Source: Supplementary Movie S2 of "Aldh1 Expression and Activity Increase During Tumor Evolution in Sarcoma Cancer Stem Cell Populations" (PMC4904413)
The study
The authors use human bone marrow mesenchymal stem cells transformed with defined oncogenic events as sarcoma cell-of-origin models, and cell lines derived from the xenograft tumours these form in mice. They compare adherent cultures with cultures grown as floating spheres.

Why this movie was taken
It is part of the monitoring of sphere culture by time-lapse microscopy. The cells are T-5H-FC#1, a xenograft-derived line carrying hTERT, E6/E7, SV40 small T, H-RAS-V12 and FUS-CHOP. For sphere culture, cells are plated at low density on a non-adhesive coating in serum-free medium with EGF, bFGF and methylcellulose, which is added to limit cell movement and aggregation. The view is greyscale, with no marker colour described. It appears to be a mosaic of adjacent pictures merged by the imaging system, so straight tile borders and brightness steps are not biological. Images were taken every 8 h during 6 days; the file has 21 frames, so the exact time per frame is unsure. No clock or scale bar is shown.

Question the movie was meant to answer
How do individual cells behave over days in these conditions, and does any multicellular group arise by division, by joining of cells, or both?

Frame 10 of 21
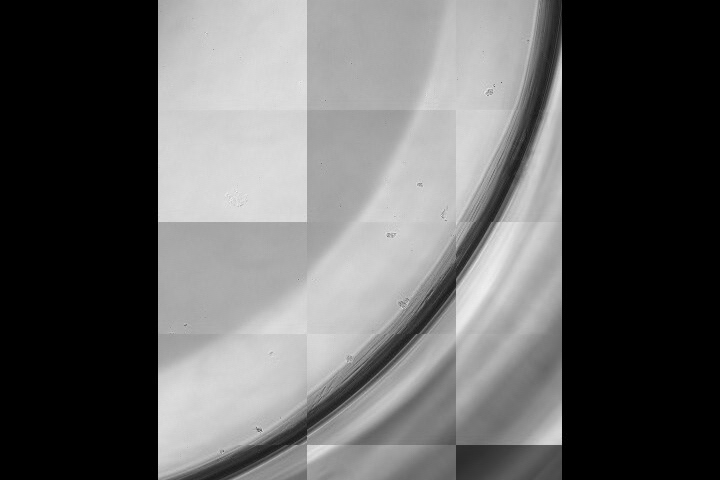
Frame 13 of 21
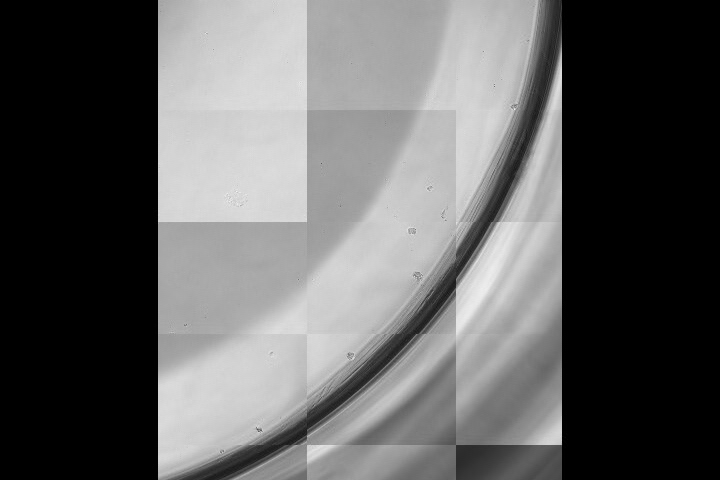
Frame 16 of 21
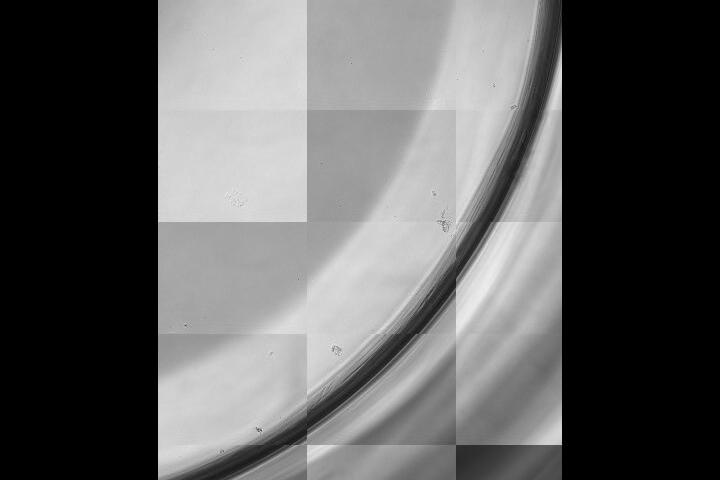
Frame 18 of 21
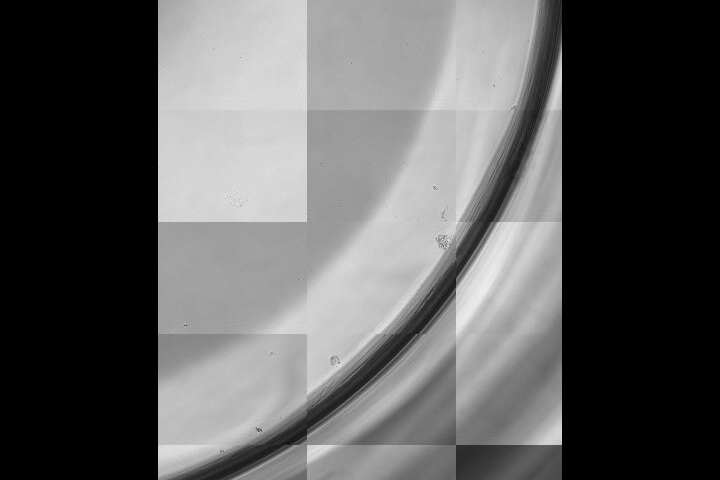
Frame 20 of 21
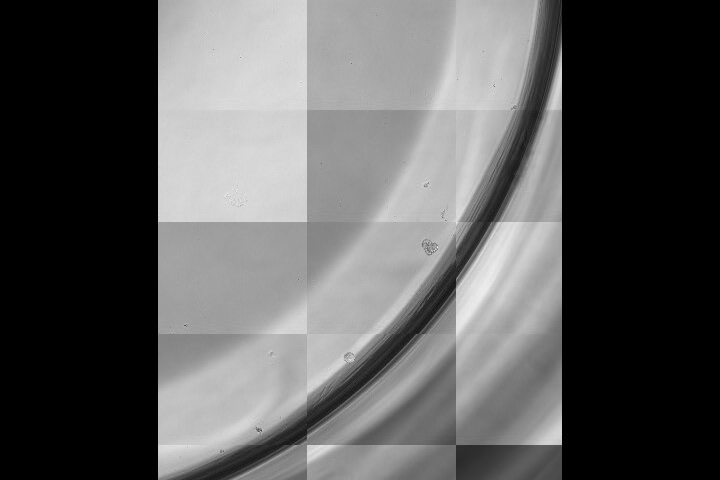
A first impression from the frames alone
Two separately grown groups become one body despite methylcellulose. Seen: two distinct groups lie side by side at frame 15. One seam-cut body is present at frame 16 and one large body at frame 17. That body then moves as a unit to frame 21 and no second group reappears. Both groups had enlarged earlier with no partner seen arriving. Inference: the largest group is a composite of at least two founding units, so sphere size or number would not report clonal self-renewal here. The contact itself falls in an 8 h gap and on a tile seam, so joining is probable but not directly resolved.

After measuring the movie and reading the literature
Two growing tumour cell clusters join into one
In one event in this movie, two small sarcoma cell clusters that had each enlarged separately meet near the edge of the well and become one larger cluster, a kind of joining the source paper already reports.

What cannot be settled comes first. Contact and adhesion were not imaged, because images are 8 h apart, there is no z-stack and frame 16 falls on a tile seam. There is no colour label, so clonal make-up is untested. The claim is one joining event in this movie.

Two groups have separate tracks from frame 2, one from midway in the well and a smaller one from nearer the centre. Each about doubles in projected area before they meet: 93 to 216 px and 54 to 109 px. No partner is seen arriving, but single arrivals could be missed, and founder cell numbers are unknown because frame 1 is out of focus. At frame 15 they lie side by side. At frame 16 one seam-cut body is visible. From frame 17 to frame 21 there is one body, two-lobed at the end.

Could the smaller group have simply left? A census finds no other object of its size after frame 15, while pasted copies of that group are recovered at every place not already an alarm, including the dark wall, in frames 16-21. The test does not cover loss out of focus or optical hiding by the wall. Another group in this movie does look smaller after lodging at the wall, but it stays visible there to the end; no such remnant is seen here.

Area is inconclusive. The merged body is 341 or 290 px against sums of 325 or 299, and 272 against 301 by a second method. Two of three values are below the sum, so area is not used as support. I put joining at about 93%, resting on the tracks and the census.

One of the two enlarged bodies at the end is therefore a composite. The other enlarges with no partner seen, which fits division and limits any claim about spheres in general. A comparable event is seen in Video S1 and labelled in Figure S2; the authors label early mergers from Video S3.

The finding is not new. The source paper cites this movie for division combined with aggregation, despite methylcellulose, says most spheres start from single cells, and tests clonality with single-cell wells. Only this particular pair is left undrawn. Mammosphere work and neurosphere work report the same limit on sphere assays. The first reader's observation and cautious inference hold, but they restate a published point.

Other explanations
1. B left, went out of focus or was hidden by the wall while A grew alone (about 4%). For: B lay at the bright wall edge at frame 15, and an upper group lodges at the wall at frames 12-13 and then looks smaller. Against: that group stays visible at one place through frame 21, whereas no remnant of B is seen along the wall. Loss out of focus is not excluded.
2. Overlap in projection or contact without adhesion (about 3%). For: no z-stack; two-lobed outline at frames 20-21. Against: one body for five frames, moving without separating.
3. Stitching artefact. It explains the shape at frame 16 only; frames 17-21 lie clear of the seam.
4. Division alone explains the size. The area data cannot exclude this by themselves, but it does not account for the loss of B.

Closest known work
Nearest is the source paper itself, PMC4904413 (opened): same line, same movie cited, same conclusion. Left as new: only the frame-by-frame description of this one pair.
PMC7865010 (opened): MCF7 mammospheres; aggregation confounds sphere efficiency, cells drift in methylcellulose and build up at well edges by 24 h; two-colour mixing gave 32% single-colour spheres in low-attachment wells. Differs in cell type and has the two-colour test missing here.
PMC3367915 (opened): neurospheres coalesce and fuse, with low-density fusion reviewed from earlier work; questions clonality. Differs in cell type and use of an optical trap.

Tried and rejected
Temporal-median segmentation was dominated by illumination change. Quadratic-background areas fail for objects touching the wall; its low values for the merged body at frames 17-19 and 21 (47-147 px) cover only part of the body in the overlay and are not used. The first pasting test counted places that were already alarms, so it was repeated with an empty-place control. An earlier version of this report called the object near (515,107) fixed; it is a group that arrives and lodges at the wall. No physical size is given, as the movie has no scale bar.

